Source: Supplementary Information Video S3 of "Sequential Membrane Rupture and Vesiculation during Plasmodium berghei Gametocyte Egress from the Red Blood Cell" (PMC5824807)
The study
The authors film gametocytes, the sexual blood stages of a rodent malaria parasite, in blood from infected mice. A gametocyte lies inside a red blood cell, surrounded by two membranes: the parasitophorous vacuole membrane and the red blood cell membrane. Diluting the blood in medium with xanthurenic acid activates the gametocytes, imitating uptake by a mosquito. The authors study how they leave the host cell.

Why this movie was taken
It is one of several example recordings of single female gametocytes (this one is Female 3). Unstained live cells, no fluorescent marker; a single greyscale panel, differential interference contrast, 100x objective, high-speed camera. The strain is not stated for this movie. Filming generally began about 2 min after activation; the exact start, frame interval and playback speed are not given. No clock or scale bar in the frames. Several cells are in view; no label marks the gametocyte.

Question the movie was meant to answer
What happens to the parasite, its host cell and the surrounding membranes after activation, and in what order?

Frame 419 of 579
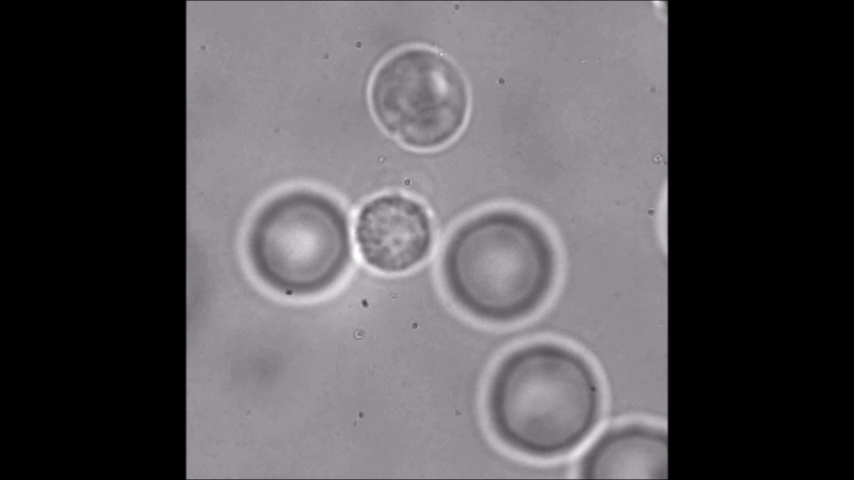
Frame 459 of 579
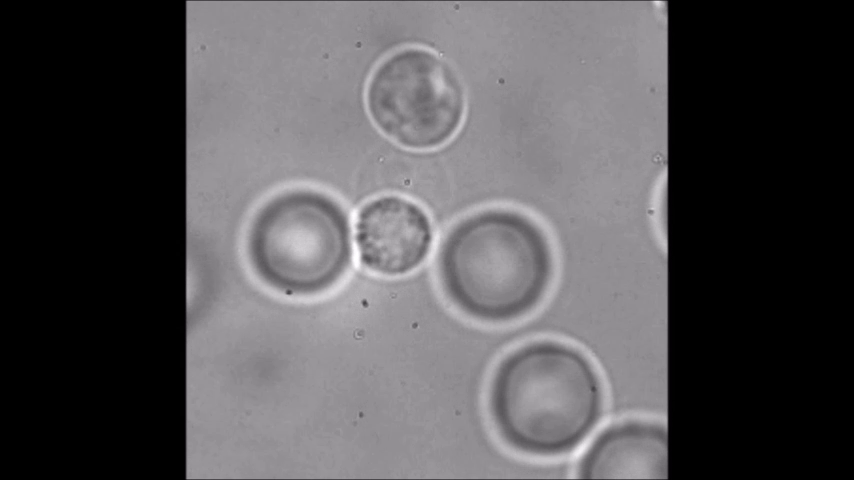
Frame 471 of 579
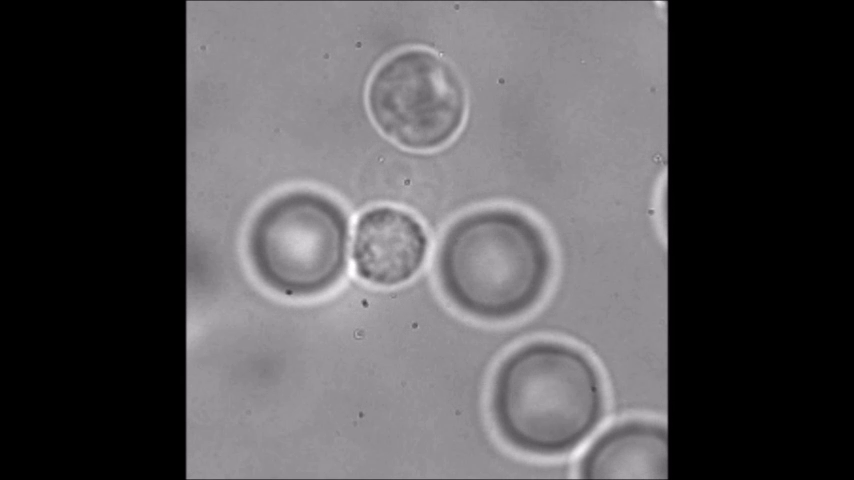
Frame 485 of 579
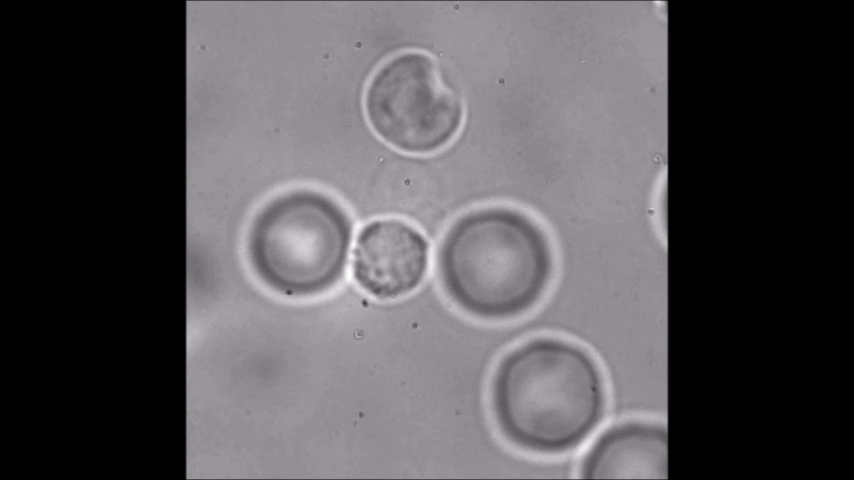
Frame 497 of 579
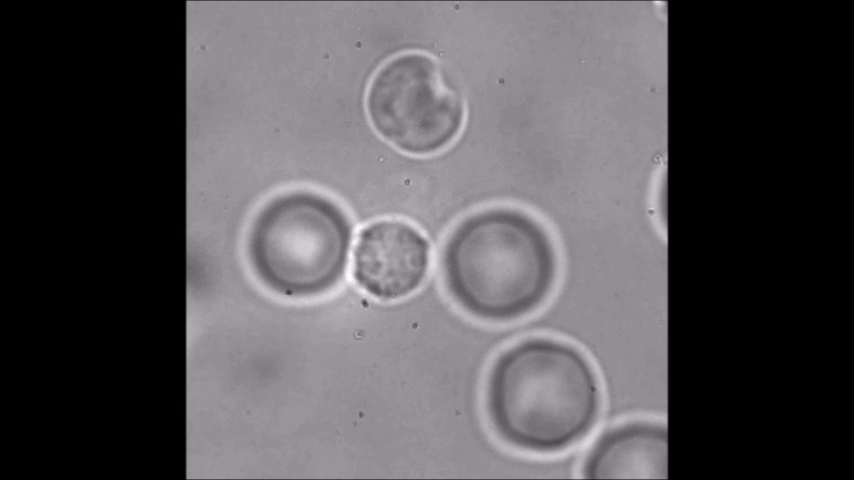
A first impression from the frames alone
A nearly empty, red-cell-sized membrane dome unfolds beside the parasite before it leaves. Seen: faint outlines on both sides of the free edge rise and spread into a dome about nine-tenths as wide as a neighbouring red cell. The parasite keeps its size and at first moves by only a few hundredths of its diameter. No dark host cytoplasm is visible at any time. Established: an openly leaking ghost cannot sustain osmotic swelling. Inference: the expansion needs a resealed ghost taking up fluid, or host membrane that was wrapped or crumpled round the parasite and is now peeling off it. Peeling would make loss of contact between membrane and parasite a separate step between haemoglobin loss and exit, and the background does not describe such a step.

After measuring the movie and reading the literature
Parasite slides out of an already full-sized membrane
In this one cell, the faint dome that seems to unfold beside the malaria parasite is most likely the empty red-cell membrane, already about full size near the start of filming, which comes into view as the parasite and membrane move apart.

A female malaria parasite leaving its red cell seems, late in this movie, to have a large empty dome unfold beside it. What could not be tested comes first: the opening is not visible, the crown of the dome is hidden by a neighbour's halo, and a projected radius is not a membrane area. Everything below concerns one cell, with one comparable cell in another movie.

The dome is real. A faint arc flanks the parasite's free edge, scoring 2.7-3.1 on a ridge test against at most 0.41 in blank background. It is about the size of a neighbouring red cell, and the parasite does not shrink.

It probably does not first unfold after frame 397. The same outline is recovered at frames 34-60 with a radius of 52 px in both halves of the data, and free fits give 50-53 px in 15 of 18 windows. Results against this are that three windows gave 36, 46 and 58 px, and that in a second analysis only 4 of 6 windows peaked at 50-54 px. The start and end sizes are firm; the middle is not.

What changes is position. Sac and parasite centres are about 17 px apart early, when the parasite fits inside against one wall, and 50 px apart at frames 460-466. The parasite is moving outward by about frames 365-412, so rise and exit overlap. Yet from 350-365 to 460-466 the sac shifts more (13.5 px) than the parasite (10.8 px). The two move apart; which drives it is untested. Afterwards the outline retracts and fades.

Of five other movies opened, one, Female 2, shows a similar slide-out, from a sac whose fitted radius goes from 52 to 56 px. Two others expel material without a dome; one is already post-egress and one is a male.

The source paper shows this cell in Fig. 1i-l, with the membrane extended at 0 s and the gamete sliding out at 15.27 s. Its text singles out Females 2 and 3, Fig. 3d shows an equivalent labelled dome and Fig. 9B draws the route. Exit of P. falciparum gametes through one opening is also published (PMC4194377).

A separate peeling step is not excluded, since the separation grew by 7-10 px while the parasite hardly moved, but it lacks positive support. The swelling ghost is unlikely. This is an already reported egress route, seen here in one cell.

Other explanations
1. Membrane peeling or slipping off the parasite as a separate step before exit (first reader). For: separation grows by 7-10 px between frames 60 and 365 while the parasite hardly moves, and the fitted sac moves more than the parasite until 466. Against: the sac outline is already full-sized at 34-60, and the main rise overlaps parasite motion. Both may be one continuous slide. About 14%.
2. Resealed ghost swelling by fluid uptake. For: Female 2's fitted radius rises from 52 to 56 px, though its outline is fading. Against: in this cell R goes from 52 to 50-52. About 3%.
3. Focus or tilt bringing an existing sac into view. For: arc score rises from about 2.0 to 3.1 with R unchanged, so visibility contributes. Against: fitted centres shift while dirt specks stay fixed. As sole cause about 7%.
4. Neighbour's halo or compression. Against: blanks at most 0.41, coherent motion in kymographs. About 1%.

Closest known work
PMC5824807 (opened, read in full): the source and nearest result; same event in the same cell, described and drawn. Left over here: only the radius and displacement numbers for one cell.
PMC4194377 (opened, passages read): P. falciparum gametes leave through a single opening, with erythrocyte ghosts beside them, in at least 50 events; different species and label, no ghost-size measurement in the passages read.
PMC8853644 (opened, passages read): P. falciparum male egress with host-membrane label, pore formation and possible echinocytosis beforehand; raises but does not test membrane resealing. Different sex and species.

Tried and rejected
First circle fit used wrongly placed masks for the side cells; redone in a check. Circle-based parasite tracking was unstable (centre jumping 224-237, or at the search limit of 249); top and bottom edge tracking replaced it. Fits with R 36-46 and 58 are reported as counter-results, not used as sac size. The last Female 2 window (205-215, R 35) followed the collapsed body, not the sac, leaving 7 of 8 windows. Sac-parasite separation was not measured in Female 2.

